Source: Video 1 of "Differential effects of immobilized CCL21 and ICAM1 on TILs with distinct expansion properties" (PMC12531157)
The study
The authors grow tumor-infiltrating lymphocytes (TILs) from patients' tumors, with or without a culture surface coated with CCL21 and ICAM1, and test TIL expansion and killing of tumor cells from the same patient.

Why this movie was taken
It is the no-TIL control for the killing assay. Patient-derived melanoma cells (same tumor as TIL sample T443) were labeled with CFSE (a cell dye, green), seeded at 20,000 per well in a 96-well plate and left 4 h to adhere. No TILs were added. Propidium iodide was added to the assay wells to mark dead cells (presumably the red/orange signal; the colour is not stated). Single panel: oblique-illumination image (grey) overlaid with fluorescence, 20x objective. Methods give 5 min intervals for 48 h; the supplement mentions a 72 h assay. No clock is printed, so the exact span is unsure. Scale bar 50 µm.

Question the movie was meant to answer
How do the labeled melanoma cells behave over the assay period without TILs, in shape, number and dye signals?

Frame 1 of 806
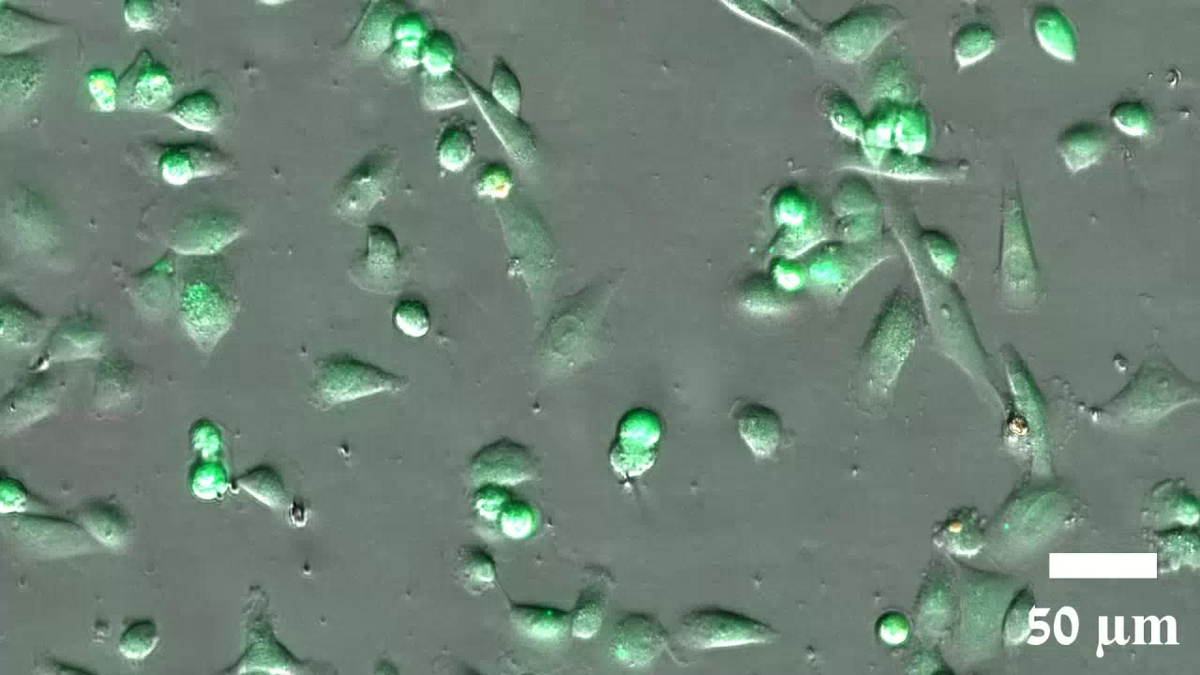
These are melanoma cells from a patient's tumour, filmed without the TILs that would normally be the killers, so the movie asks what they do when left alone: spread, migrate, divide, or die spontaneously. Each cell carries CFSE, which esterases trap inside and which then couples covalently to intracellular proteins. Living cells therefore keep it, slowly losing it through protein turnover and halving it at each division. Propidium iodide in the medium is kept out by an intact membrane; it binds nucleic acids once that membrane fails, so it reports late death rather than its onset.

About four hours after seeding, most cells have already attached and are sparse enough to have free substrate around them. Many have spread into flat, tapered or spindle shapes with long processes, implying working adhesions and a polarised cytoskeleton. Others remain round, singly or perched in clusters on spread neighbours, and give the strongest CFSE signal, probably in part because a rounded cell stacks its dye into a thicker column. These may be late attachers, cells preparing to divide, or failing cells; one frame cannot tell. Only a few shrunken, granular bodies carry the presumed propidium iodide signal, so baseline death, perhaps from dissociation and labelling, looks low.

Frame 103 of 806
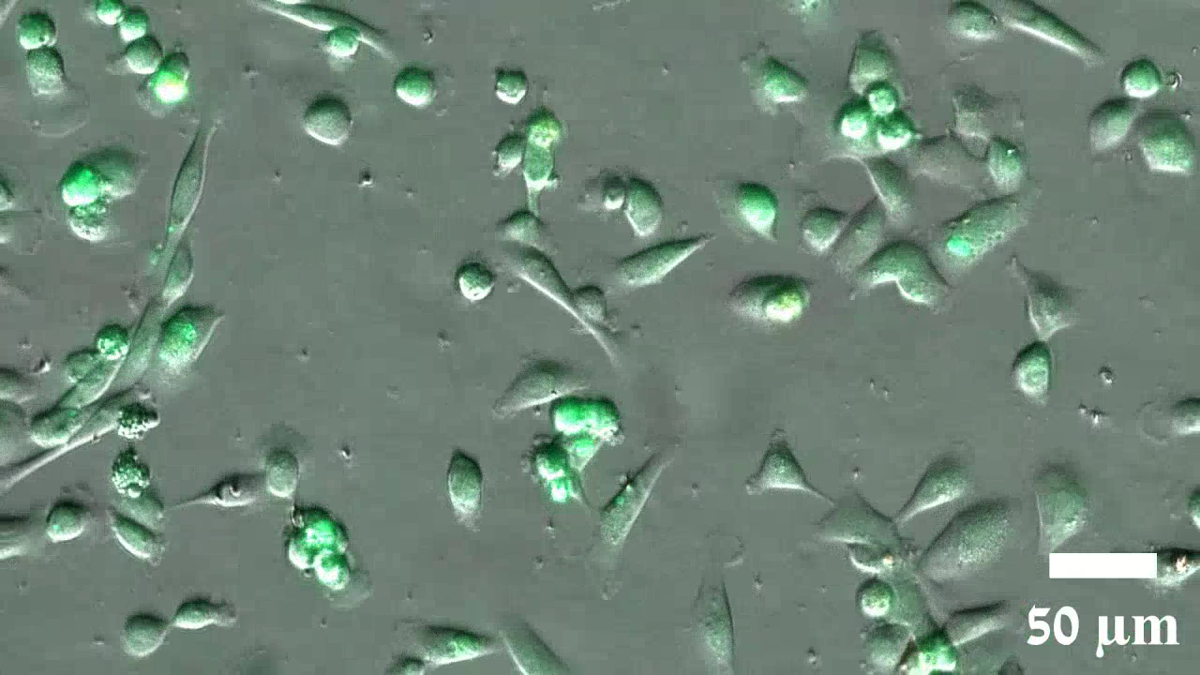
The melanoma cells migrate, divide and, in one lineage, fail soon after division over this interval, about 8.5 h if frames are 5 min apart. On the left, a spread cell rounds up into a smooth sphere and cleaves in two about an hour later, so this is a genuine mitosis. The daughters flatten again, but about 75 min after cleavage both round up and bleb coarsely while still excluding PI. Such matched timing suggests that apoptosis followed a faulty mitosis or damage inherited from the mother; blebbing alone does not prove it.

In the upper-right group, one cell stretches a thin process toward a distant neighbour and then loses that link, as expected when protrusion, adhesion turnover and actomyosin contraction cycle. Several CFSE-bright round cells stay clustered on spread cells for hours, far longer than that mitosis, so most are probably poorly attached or failing. One, against a spindle-shaped neighbour, gains the presumed propidium iodide signal midway while keeping CFSE: its membrane has failed, but protein-bound dye remains. The spindle cell stays unstained, so this death is local and needs no TIL.

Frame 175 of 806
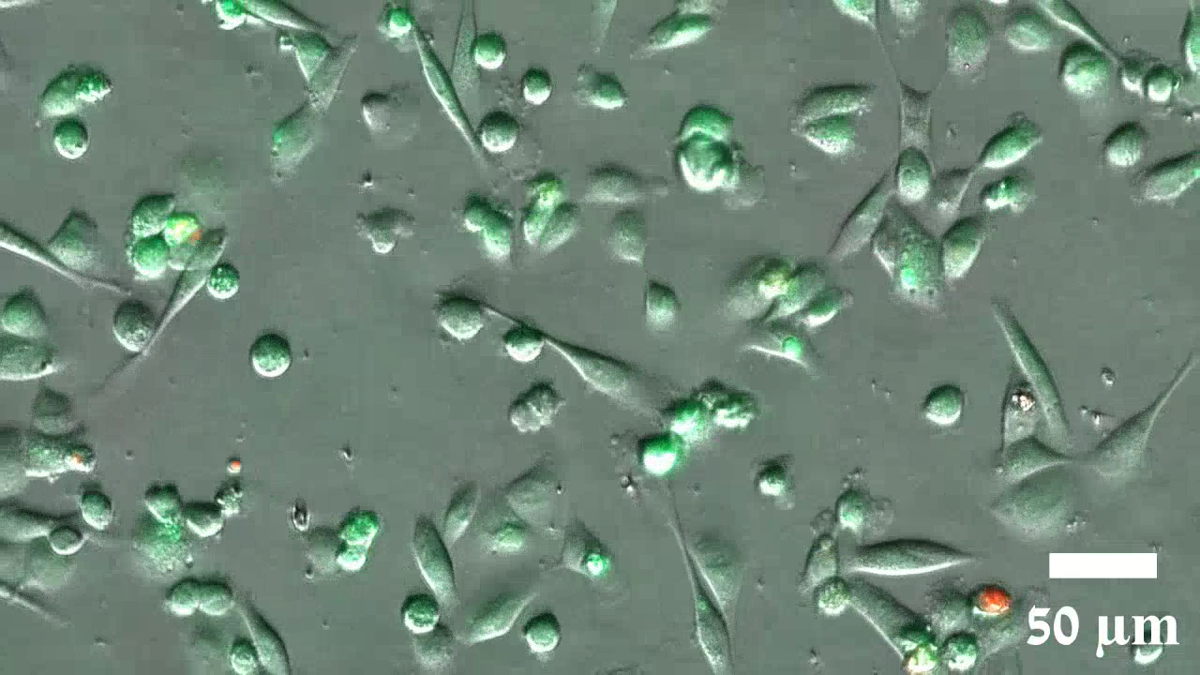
The melanoma population is proliferating and dying at once, at a low level, while migrating. On the left, a cell that has been round for more than an hour cleaves into two within about 10 min, a clear division. A cleft alone is not enough evidence: at upper centre, two separate round cells meet, flatten against each other and part again without any division. The field looks somewhat fuller, though migration across its borders could contribute.

The blebbed sibling cells on the left each gain a focal presumed propidium iodide signal at almost the same time, about 5 h after their blebbing began. This is the order expected of apoptosis that ends in membrane failure because nothing clears the remains. At lower right, a strongly PI-positive body is already stained when it crosses the lower border early in this roughly 6 h interval and joins the cluster there, so that death happened out of view.

Left of the central cluster, a weakly CFSE-labelled cell blebs for more than 5 h without taking up PI, even as neighbours move it. Actomyosin is probably still contracting beneath an intact membrane, so apoptosis is possible but unproven. The central CFSE-bright round cells still have not spread.

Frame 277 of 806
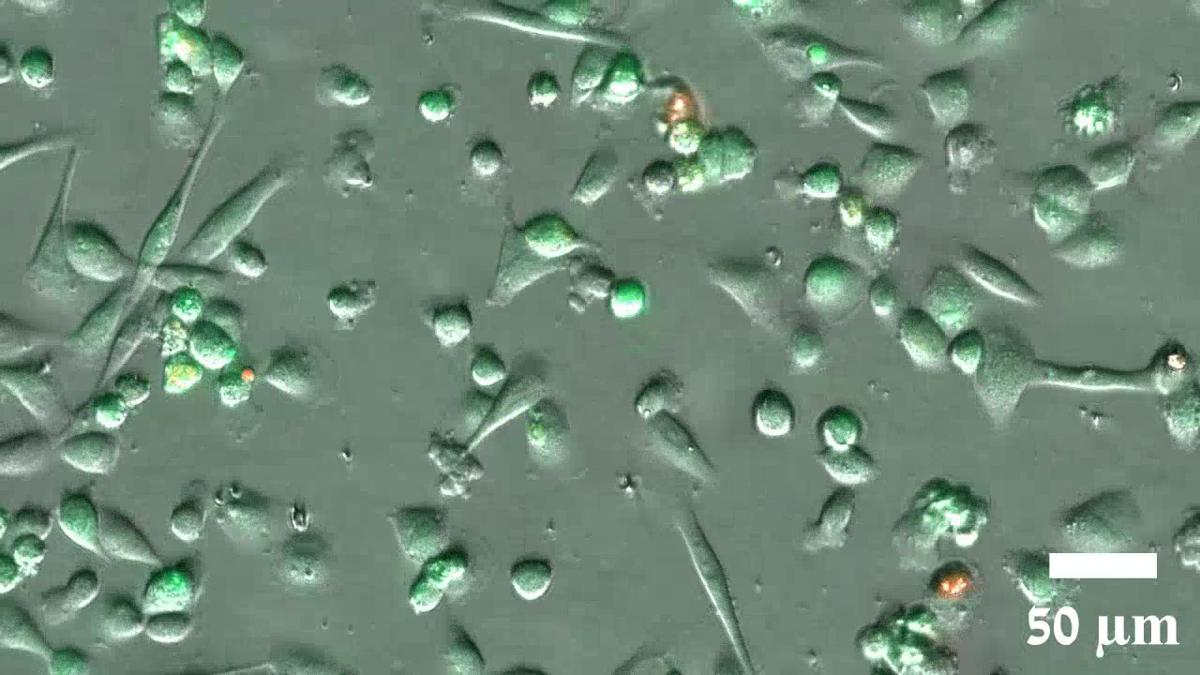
The melanoma cells mainly migrate and regroup over this roughly 8.5 h interval, while spontaneous death stays sporadic and their number shows no clear change. At upper centre, a crumpled, blebbed cell group persists for hours before a PI-positive body appears among it late in the interval. That order fits apoptosis followed by loss of membrane integrity, though cell contacts make its exact source uncertain. The earlier PI-positive cell at lower right has shrunk and stays stained, as a corpse that nothing has cleared would.

Motile cells also seem to transport remains: a small PI-positive body on the left leaves open substrate and then travels with a cell cluster. Adhesion is enough to explain this; engulfment is possible but not shown.

Rounding is not always terminal. At lower left, a CFSE-bright round cell flattens into a tapered shape without an obvious division, so it probably rebuilt its adhesions. The brightest central cell remains round and PI-negative, so rounding alone is a poor measure of death.

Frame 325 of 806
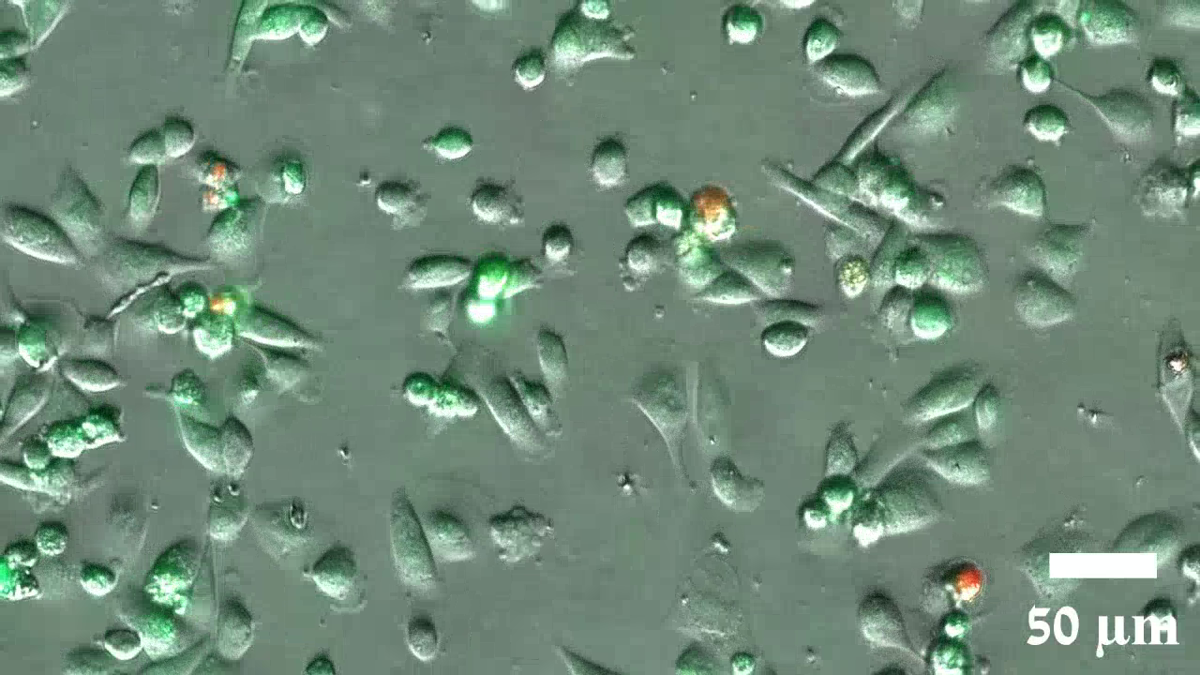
The melanoma cells spend these roughly 4 h breaking and remaking contacts while dead material stays in place or is dragged along. On the left, the long crossed spindle cells withdraw within about 2 h, probably as actomyosin contraction overcomes weakening adhesions. A refractile strand is left there, perhaps a detached process, though a stray fibre is possible. At far right, a cell bridging to a small PI-positive body lets go early; the body stays put, so it is probably stuck to the substrate.

The upper-left cluster carries fragments that are already faintly PI-positive at the start. They stand out more clearly from about an hour in, as their carrier cell moves away from its neighbours, so a change of focus or orientation explains this better than new membrane failure. The PI-positive body at upper centre travels with its living neighbours, extending the adhesion-driven transport seen earlier.

PI also misses some damage: the crumpled, CFSE-poor aggregate that began beside a spindle cell below centre stays PI-negative. It may have intact membranes, or consist of fragments with little nucleic acid. Cell number shows no clear change.

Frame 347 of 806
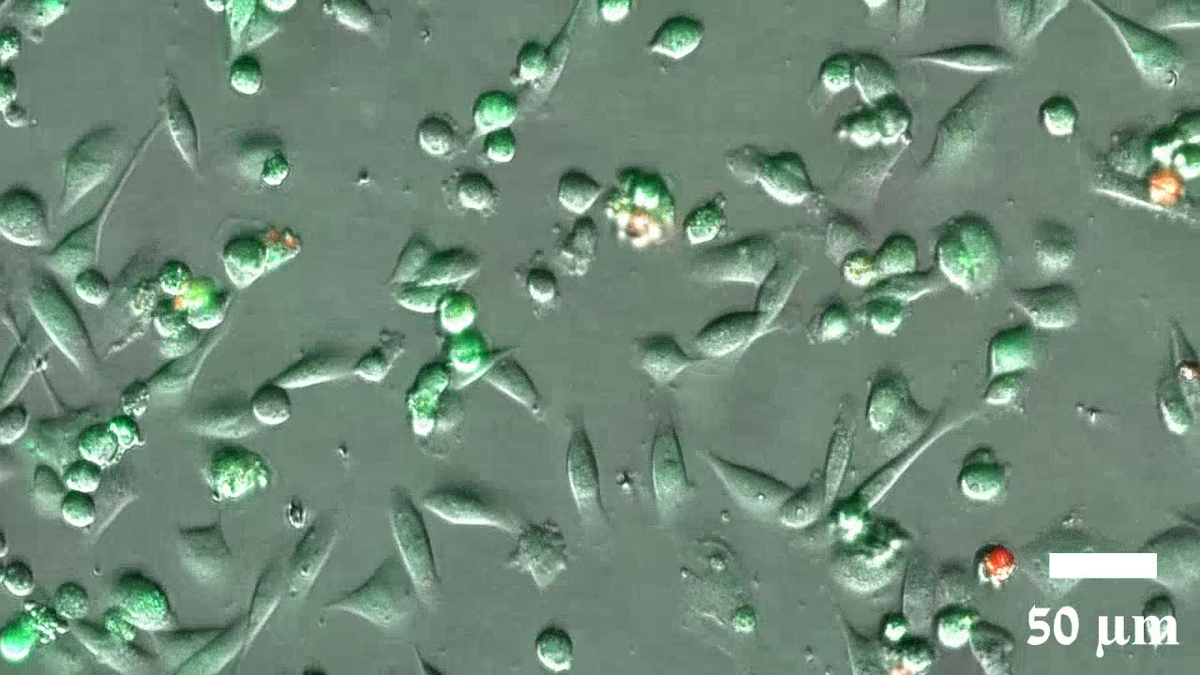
The melanoma cells keep pulling on neighbours and debris over this interval, just under 2 h at 5 min per frame, with no clear rise in death. At upper left, PI-positive fragments ride at the end of a living cell that moves toward the neighbouring cluster. The refractile strand noted earlier was not fixed in place: it swings, then ends up beside that cluster, so adhesion probably captured it.

At upper centre, the compact PI-positive body changes into paler, scattered granules as its cluster moves off its spread neighbours. This suggests a corpse breaking up, although a focus change could exaggerate it.

At lower left, a spread cell bearing a granular CFSE-bright mass moves inward, then within about 20 min only a compact granular body remains. Its contraction and loss of adhesion would fit, but PI exclusion argues against membrane rupture so far.

A PI-positive cell enters with its group from the far-right border, so it is not evidence of death within this interval.

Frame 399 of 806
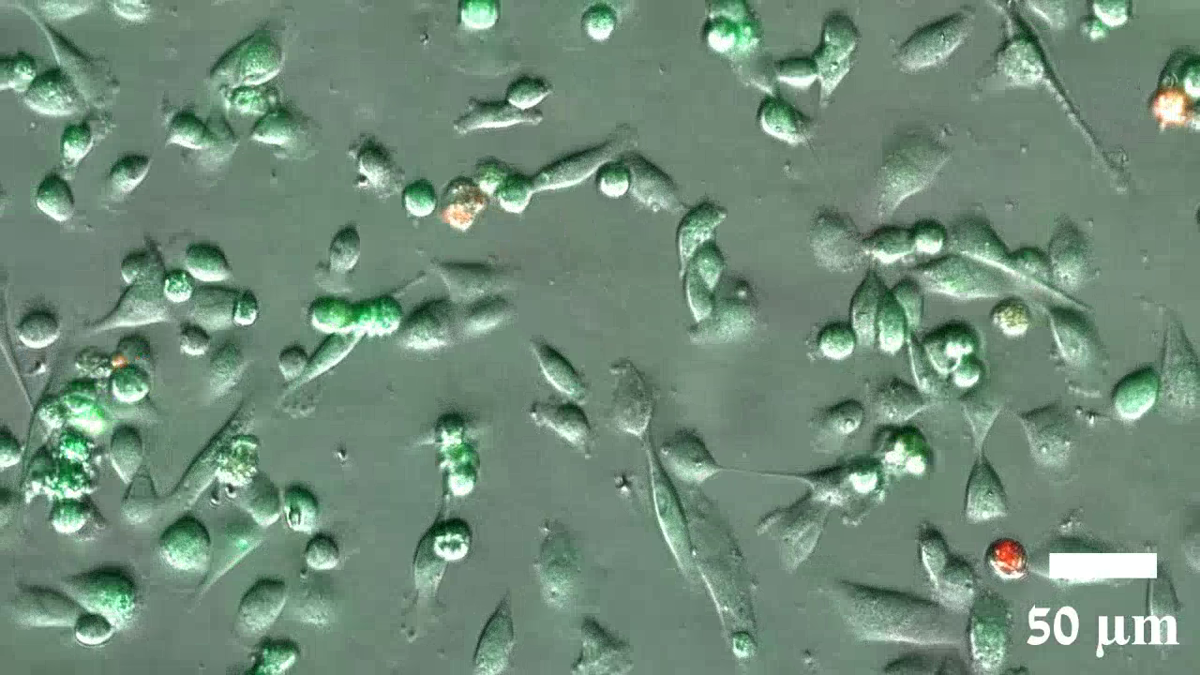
The melanoma cells spend this interval, about 4.3 h at 5 min per frame, migrating and rearranging, with no clear rise in death. Their movement carries poorly attached cells and corpses along: the upper-centre PI-positive body travels roughly 80 µm with its living neighbours, and the central CFSE-bright round pair shifts with a spindle cell. The body looked compact again within about 1.5 h, so its earlier scattering was probably a change of focus or orientation rather than break-up. The isolated lower-right corpse stays put, as expected without a motile carrier.

One member of the bright pair becomes coarsely lobed late on while still excluding PI. Cortical contraction could be starting to bleb it, but its fate is open. At lower left, the granular CFSE-bright body persists almost in place and PI-negative, so its membrane is probably still intact. Just above it, a blebbing, refractile cell gives way to flatter cells, perhaps after division, though cell crossings prevent certainty.

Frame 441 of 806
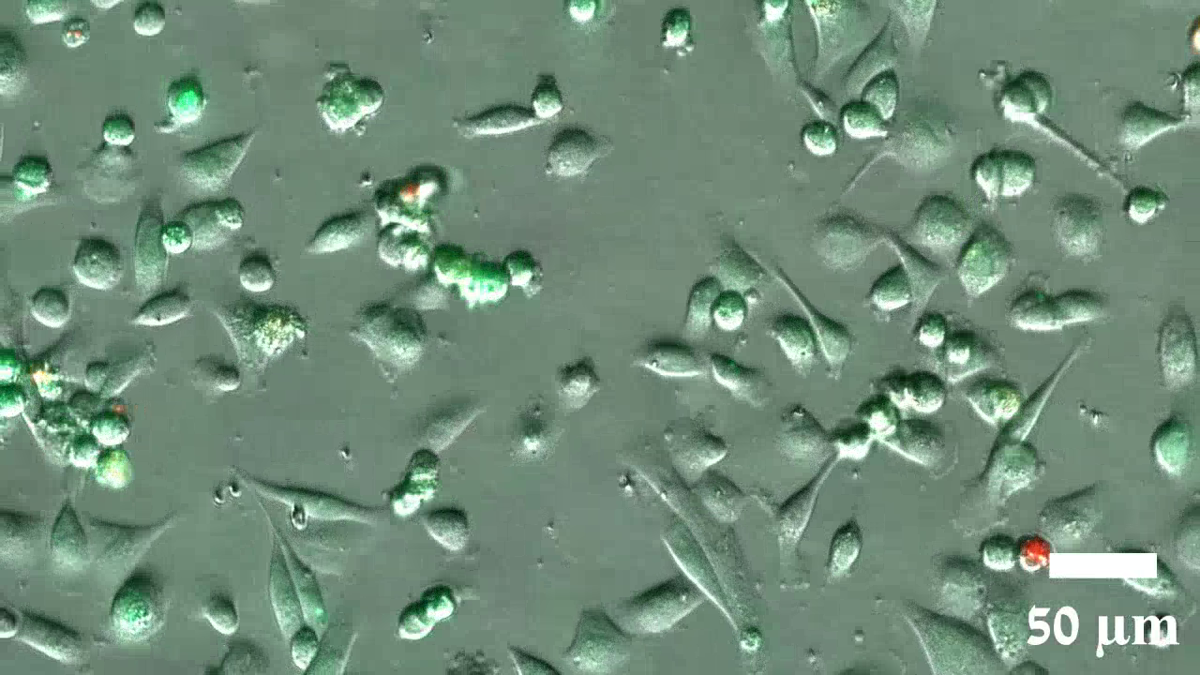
Motile melanoma cells gather poorly attached ones into larger aggregates over these roughly 3.5 h, without a clear rise in death. The CFSE-bright round group left of centre moves up with its carriers and joins the cluster holding the PI-positive body. Its members still exclude PI, so lobing has not led to membrane rupture. Two round-cell groups at right also merge, probably because cell-cell adhesion outcompetes weak substrate grip.

The lower-right corpse, long stationary, shifts about 13 µm once a round neighbour reaches it, supporting passive displacement. The far-right PI-positive body moves with its group to the border, where it passes in and out of view; it was not cleared.

The granular CFSE-bright mass at lower left now travels about 60 µm with a spread, tapering cell, so my earlier idea of a contracted, detached cell looks doubtful; attached or engulfed debris is possible.

At upper right, a cell that has stayed round for about 2 h is met by a neighbour from the group below, which reaches up a process and rounds against it. The resulting doublet comes from contact between two cells rather than cytokinesis, so no division is confirmed here.

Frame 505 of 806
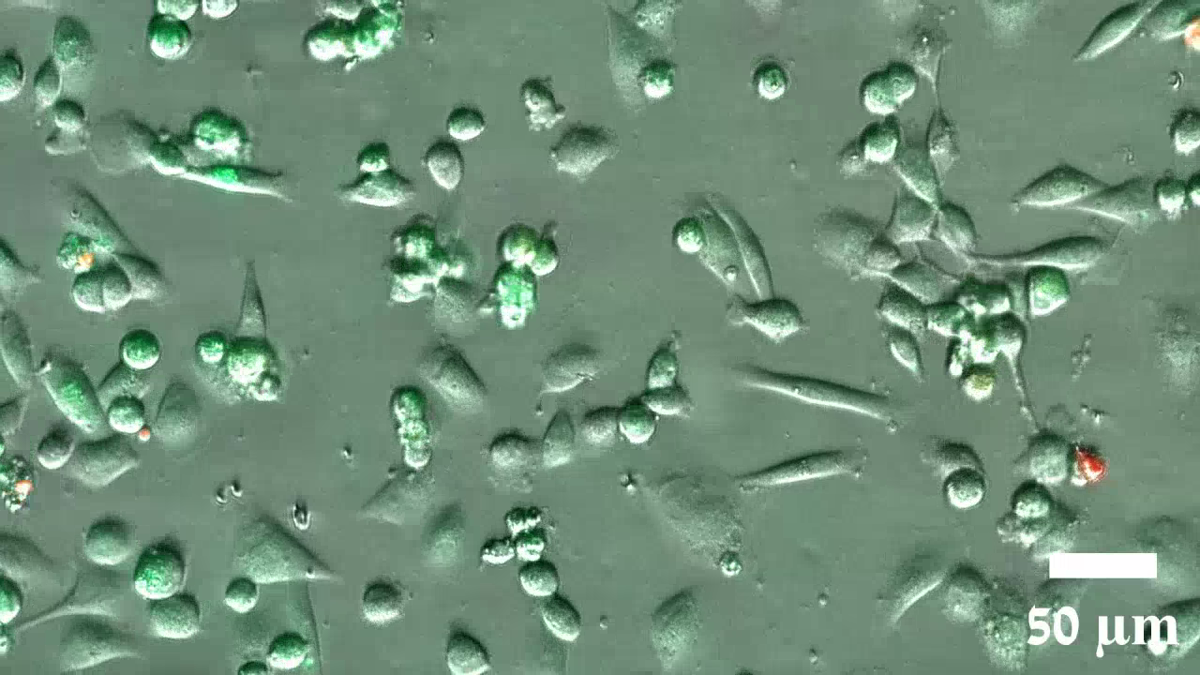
The melanoma cells keep exchanging partners over this interval, about 5.3 h at 5 min per frame, and their aggregates prove reversible. The CFSE-bright group that had joined the PI-positive cluster separates within an hour; the two now lie side by side. Probably traction from the spread carrier cells overcomes weak cell-cell adhesion. At right, by contrast, round cells pack more tightly among spread neighbours.

The cluster's PI signal fades by mid-interval, perhaps because the corpse is buried, out of focus or breaking up; this is not recovery. The lower-right corpse moves about 50 µm in roughly an hour and then partly back, so an attached motile cell probably drags it.

Below centre, a cell with a brighter CFSE-labelled companion rounds up, cleaves after about an hour, and both daughters bleb coarsely within about 40 min while excluding PI. This repeats the fate of the left-hand lineage early in the recording, and again suggests apoptosis soon after a faulty mitosis or inherited damage; dye loading or light stress could contribute.

At upper left, a CFSE-bright round cell spreads into a spindle yet keeps a bright core. Thickness alone therefore cannot explain strong CFSE: heavy labelling, few divisions or engulfed material could.

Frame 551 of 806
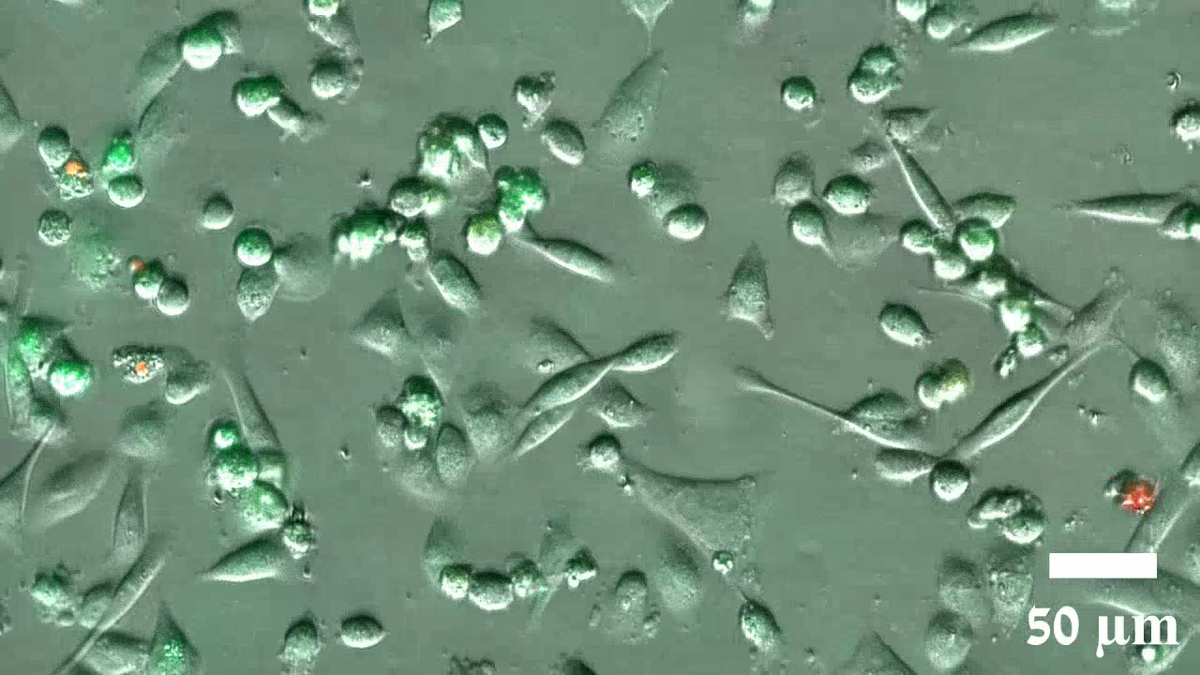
Motile melanoma cells keep passing poorly attached partners between aggregates over this interval, about 3.8 h at 5 min per frame. At upper left, a lobed CFSE-bright mass leaves the bright-cored spindle, appears beneath a rounded, dim cell and joins the central aggregate. The two central groups, separate at the start, are linked again by the end, so their contacts form repeatedly without becoming permanent. At right, the tight packing loosens: neighbours stretch into long spindles, the round cells string out, and a weakly PI-tinged one is left outside, probably because traction outcompetes cell-cell adhesion.

The CFSE-bright lobed stack below and left of centre stays lobed throughout without spreading, making a single ordinary division unlikely; it still excludes PI, so apoptosis remains unproven. Beside the blebbed siblings below centre, a round body, probably their CFSE-bright companion, turns PI-positive about an hour in and then dims over the next hour. The siblings themselves still exclude PI and end as granular remnants in line with it, so PI reports their neighbour's failure before theirs.

On the left, a PI-positive corpse travels inward alongside CFSE-bright cells. Death shows no clear acceleration.

